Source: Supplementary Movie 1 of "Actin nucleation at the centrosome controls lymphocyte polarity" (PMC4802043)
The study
The authors use mouse IIA1.6 B-lymphoma cells to study the centrosome and the actin cytoskeleton. Cells are incubated with latex beads that either carry a ligand engaging the B-cell antigen receptor (BCR-ligand+) or carry a control protein that does not (BCR-ligand-).

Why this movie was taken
It is an in vitro assay with no intact cells. After 60 min with beads, cells were treated with nocodazole and cytochalasin D and lysed, and centrosomes were purified on sucrose gradients. Centrosomes were placed on the surface of an open chamber, then given Alexa-568-labelled actin monomers (1 µM) with profilin and ATP, and filmed by TIRF microscopy. Left panel: centrosome preparation from BCR-ligand- cells; right panel: from BCR-ligand+ cells. The only signal is labelled actin, displayed in inverted grey (darker means more actin). The printed clock runs from 0 to 19 min over 20 frames, about 1 min apart. Scale bar 5 µm.

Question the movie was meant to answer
How does actin assembly in the presence of isolated centrosomes compare between the two bead conditions, if it differs at all?

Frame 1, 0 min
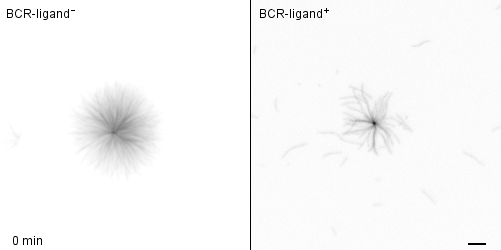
The centrosome is best known for organising microtubules, but isolated centrosomes can also nucleate actin filaments, and in other work this depends on the Arp2/3 complex associated with pericentriolar material. Here the organelle is tested outside the cell. Nocodazole and cytochalasin D were used to dismantle the existing cytoskeleton, so the filaments should be new polymer built from the supplied monomers. Profilin suppresses spontaneous nucleation while letting barbed ends elongate, which makes filament number around a centrosome a readout of the nucleating activity it kept after purification. The experiment asks whether antigen receptor engagement changed that activity.

Both preparations have already assembled asters, so clock 0 is not the start of polymerisation: filaments reach about 13 µm from the control centrosome and about 10 µm from the BCR-ligand+ one, probably several minutes of growth at 1 µM actin. The control aster is a dense, nearly symmetric halo whose filaments overlap too much to count. The BCR-ligand+ aster is sparse, with separate filaments or thin bundles and gaps between them, around a compact actin-rich focus. Short filaments lie free around it, either spontaneously nucleated or detached. The asters differ modestly in reach but strongly in density, so filament number looks like the larger difference. Still, this is one main aster per condition, and their start times may not match.

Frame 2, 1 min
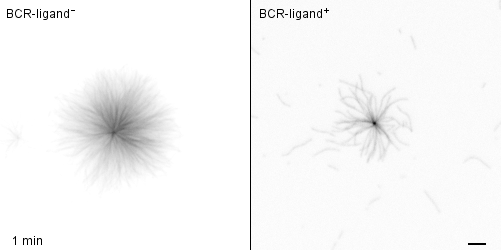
Both asters are still adding actin, but the control centrosome gains much more polymer. Its halo extends about 4 µm on all sides, with outer tips at roughly 18 µm, and gets denser near the centre. Elongation alone lengthens filaments without adding any near the core, so the centrosome is probably still nucleating, although more filaments settling into the TIRF layer would look similar.

The BCR-ligand+ filaments lengthen by about 2 µm, with no clear rise in number. Free filaments nearby lengthen by a similar amount, close to the barbed-end rate measured at 1 µM actin in other TIRF work, about 2 µm/min [PMC10216264], so growth is not stalled and this centrosome seems limited by how few filaments it starts. Changes in filament shape fit thermal bending around one anchored focus.

The panels are displayed differently: the control background is clipped to pure white while the BCR-ligand+ background keeps its noise. Faint free filaments in the control could therefore be hidden, and equal darkness need not mean equal actin.

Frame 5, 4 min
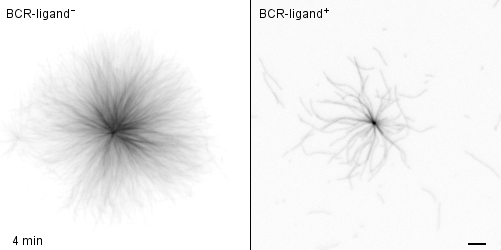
The control centrosome keeps building polymer on two fronts. Its halo widens steadily, from about 18 to 28 µm in radius, while actin near the core also grows denser minute by minute. Growth at outward-facing barbed ends, the polarity reported for centrosomal asters, would not thicken the core, so continued nucleation remains the likelier reading, although bundling or settling into the TIRF layer could contribute. The edge advances at roughly 3 µm/min, faster than expected at 1 µM actin, so faint tips becoming visible probably add to it.

BCR-ligand+ filaments lengthen by about 2 µm/min, reaching roughly 16–20 µm, but the gaps between them do not fill in. They elongate at near the expected rate without clear new nucleation, so the monomer supply does not seem to explain the sparse aster.

The control field also holds a small, faint second aster, which the large halo reaches by 3–4 min. Nucleating capacity therefore probably varies within one preparation, a caution for comparing single asters.

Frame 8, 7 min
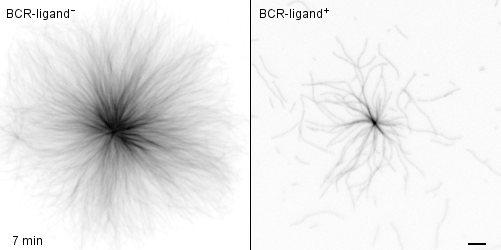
The control centrosome is still gaining polymer without sign of a plateau, so monomer is not yet limiting near it. Its halo reaches roughly 35 µm where the edge is still in view, and actin within about 10 µm of the core has darkened by a further third or so since 4 min. Outward growth of tips that passed this zone minutes ago cannot add to it, so this continues to favour ongoing nucleation, with settling into the TIRF layer as the alternative. Radial spokes stand out more as the core darkens, but spokes and the lanes between them gain actin in proportion, so there is no sign that filaments are being gathered from the lanes into bundles.

The BCR-ligand+ aster lengthens to about 21–25 µm, again near 2 µm/min, and a free filament below it also grows clearly, so monomer remains available there too. About the same number of strands leaves the focus as at 1 min, while the signal close to it has risen by about half since clock 0, against about 2.5-fold in the control. Weak nucleation therefore cannot be excluded, though bending into the TIRF layer could do the same. Outer segments that seem unattached may be detached filaments, or attached ones partly outside that layer.

The control halo now meets the field edge, so its reach will soon be underestimated.

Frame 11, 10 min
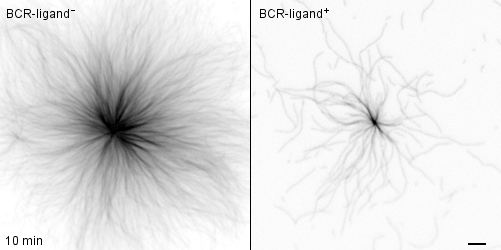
The control centrosome keeps accumulating polymer throughout its aster. Actin around the core darkens further, and the dark inner spokes look longer, but the paler lanes between them gain just as much in proportion, about 17–20% in 3 min. The spokes do not become fewer, wider or higher in relative contrast, so this looks like more filaments everywhere rather than neighbours being drawn together. Bundling may still occur: a closely related centrosome assay contains 0.25% methylcellulose [PMC6545563], and more than 0.2% can bundle actin [PMC2443286]. It just is not needed to explain this change. The halo now runs past most of the field edge, and the nearly black core begins to hide further gains.

BCR-ligand+ filaments still lengthen by roughly 2 µm/min, the longest reaching about 30 µm, so monomer is not exhausted there. More filaments are visible below the focus, but the number of strands leaving the focus has hardly changed since 1 min, so these are mostly older filaments growing outward, detached filaments or filaments entering the TIRF layer, with at most weak nucleation. Wide gaps persist: ten minutes of growth has not turned this aster into a control-like one, arguing against a simple delayed start.

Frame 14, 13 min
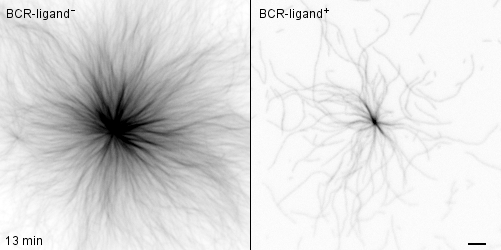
The control centrosome is still adding actin across the whole aster. Lanes and spokes both darken by about 15% in 3 min, so polymer is not simply moving from one to the other. Net accumulation continues near the core, from continued nucleation or from more filaments entering the TIRF layer. The blackened core widens and is now too dark on this display to show further gain, and the halo overruns the field, so both readouts underestimate the control.

The BCR-ligand+ filaments keep elongating, but the aster's longest reach grows little because they curve. An upper filament and one to the upper right each add roughly 6–7 µm along their length, still about 2 µm/min. At 30 µm or more they exceed actin's known persistence length of about 10 µm, so thermal bending is expected. Faint short filaments become more visible below, perhaps spontaneously nucleated or detached, but the focus stays compact and the gaps remain. About 10 µm from the focus, where tips passed long ago, BCR-ligand+ signal has risen only modestly since 4 min while the control's has gone up by about three quarters, so filament number still limits this aster.

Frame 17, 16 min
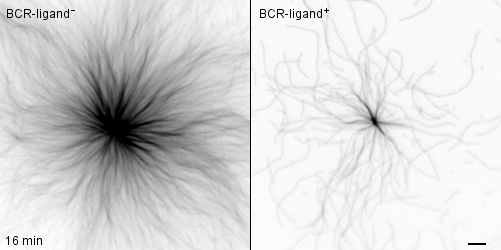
The control centrosome's aster is still gaining actin, though more slowly than before. In the outer halo, 20–35 µm from the core, signal rises by about 17–26% in 3 min, and spokes and lanes nearer the core rise together by about 8–10%. Inner spokes look darker farther out, and neighbours shift, touch and separate, but they do not become fewer or stand out more from the lanes, so filaments appear to fluctuate sideways rather than progressively bundle. The core is saturated, so slowing there cannot be read. The outer halo is not saturated and also slows, which could mean less nucleation, depleting monomer, bleaching or a TIRF layer that is filling up.

In the BCR-ligand+ field, the long upper-right filament's tip advances about 6–7 µm in 3 min, still roughly 2 µm/min, so barbed-end growth has not slowed there. Filaments bend and loop freely, especially away from the focus, while the focus stays anchored and compact. The strands below it overlap more, but the number leaving the focus is steady, so lengthening and curling explain this without new nucleation. Persistent growth from few filaments fits a centrosome with less active nucleator, perhaps less Arp2/3, although labelled actin alone cannot identify what was lost.

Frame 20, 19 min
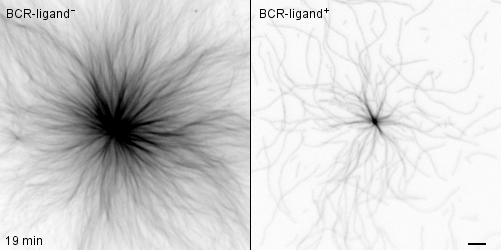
The control centrosome's aster is still gaining actin, but the gain has slowed again. Its outer halo, which is not saturated, darkens by about 10–15% over these 3 min, roughly half the amount it added between 10 and 13 min. Nearer the core the rise is only about 4%, partly because the centre is already black. Inner spokes shift, split and rejoin from minute to minute without net coarsening, as expected for crowded filaments fluctuating around a tethered core. A filling TIRF layer, bleaching, monomer depletion or fading nucleation could all cause the slowing.

In the BCR-ligand+ field, filaments still lengthen: the tip of the long upper-right one moves another 6 µm or so toward the field edge, at about 2 µm/min, so polymerisable actin remains. Short free filaments still lie between the strands, without a clear increase. The strands leaving the focus are about as many as at 1 min, although the signal close to it has nearly doubled since clock 0, which leaves room for weak nucleation or more filaments settling near the surface.

After 19 minutes the asters still differ mainly in filament number, consistent with reduced centrosomal nucleation after receptor engagement. One possibility is that nucleator leaves the centrosome during activation; a review describes Arp2/3 shifting from the centrosome to the synapse in B cells [PMC8873515]. Variation between individual centrosomes remains an alternative, so many asters would need counting.

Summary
An isolated centrosome can nucleate actin filaments, in other work through Arp2/3, and profilin keeps spontaneous nucleation low. Aster density therefore mainly reports how many filaments a centrosome starts and holds. Both asters already exist at clock 0, so initiation is not seen.

The control aster is dense from the start. Its outer tips move from about 14 to 28 µm by 4 min and reach the field edge by about 7 min. Actin also keeps accumulating behind those tips: 8–10 µm from the core, signal about doubles between 4 and 19 min. This suggests continued nucleation, although settling into the TIRF layer could contribute. Inner spokes and the lanes between them darken in proportion, so no net bundling is evident. Accumulation slows after about 13 min but has not clearly stopped by 19 min; the core is saturated by then.

The BCR-ligand+ aster stays sparse. Its filaments elongate at roughly 2 µm/min throughout and increasingly curve, while free filaments also grow. About 15–19 strands cross a circle 8 µm from the focus throughout, and signal 8–10 µm out rises only about 15% after 4 min. Polymerisable actin is therefore still available, and low filament number probably limits this aster. Signal close to the focus nearly doubles over the movie, so weak nucleation is possible.

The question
In this pair, the centrosome from BCR-ligand+ cells assembles much less actin than the control. The difference is present at 0 min, is strong at 4 min and persists at 10, 13 and 19 min. Sustained filament elongation argues against monomer shortage, and persistent gaps argue against a simple delay. Reduced nucleation, or poorer filament retention, is the likeliest reading.

The movie answers the question partly. The contrast between these two asters is clear, but one main aster per condition cannot establish a population effect. The panels are displayed differently, with the control background clipped to white and its core saturating, so darkness cannot be compared directly between them. Labelled actin alone cannot show whether nucleator was lost, inhibited or damaged during purification.

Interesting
First, a faint second aster sits about 27 µm from the main control aster from 0 min, then is overrun by its halo. Centrosomes in one preparation may differ in nucleating capacity, or this could be a fragment. I am confident it exists, not what it is. Staining γ-tubulin and Arp2/3, then scoring many asters, would test this.

Second, the control edge advances steadily at about 3.3 µm/min for 7 min, against about 2 µm/min for BCR-ligand+ filaments, a rate close to that measured for 1 µM actin in other work [PMC10216264]. A formin using profilin-actin could speed elongation, but faint tips becoming visible is at least as likely. My confidence is low. Tracking sparsely labelled single filaments at matched contrast, with and without a formin inhibitor, would separate these.

Third, the control gains actin behind its tips while the spoke pattern keeps the same relative contrast. New filaments may start beside existing ones, as Arp2/3 branching would do, or filaments may settle evenly onto the surface. I am confident of the proportional gain, not its cause. Adding a second colour of actin with brief capping, or an Arp2/3 inhibitor partway through, would show where new filaments start.

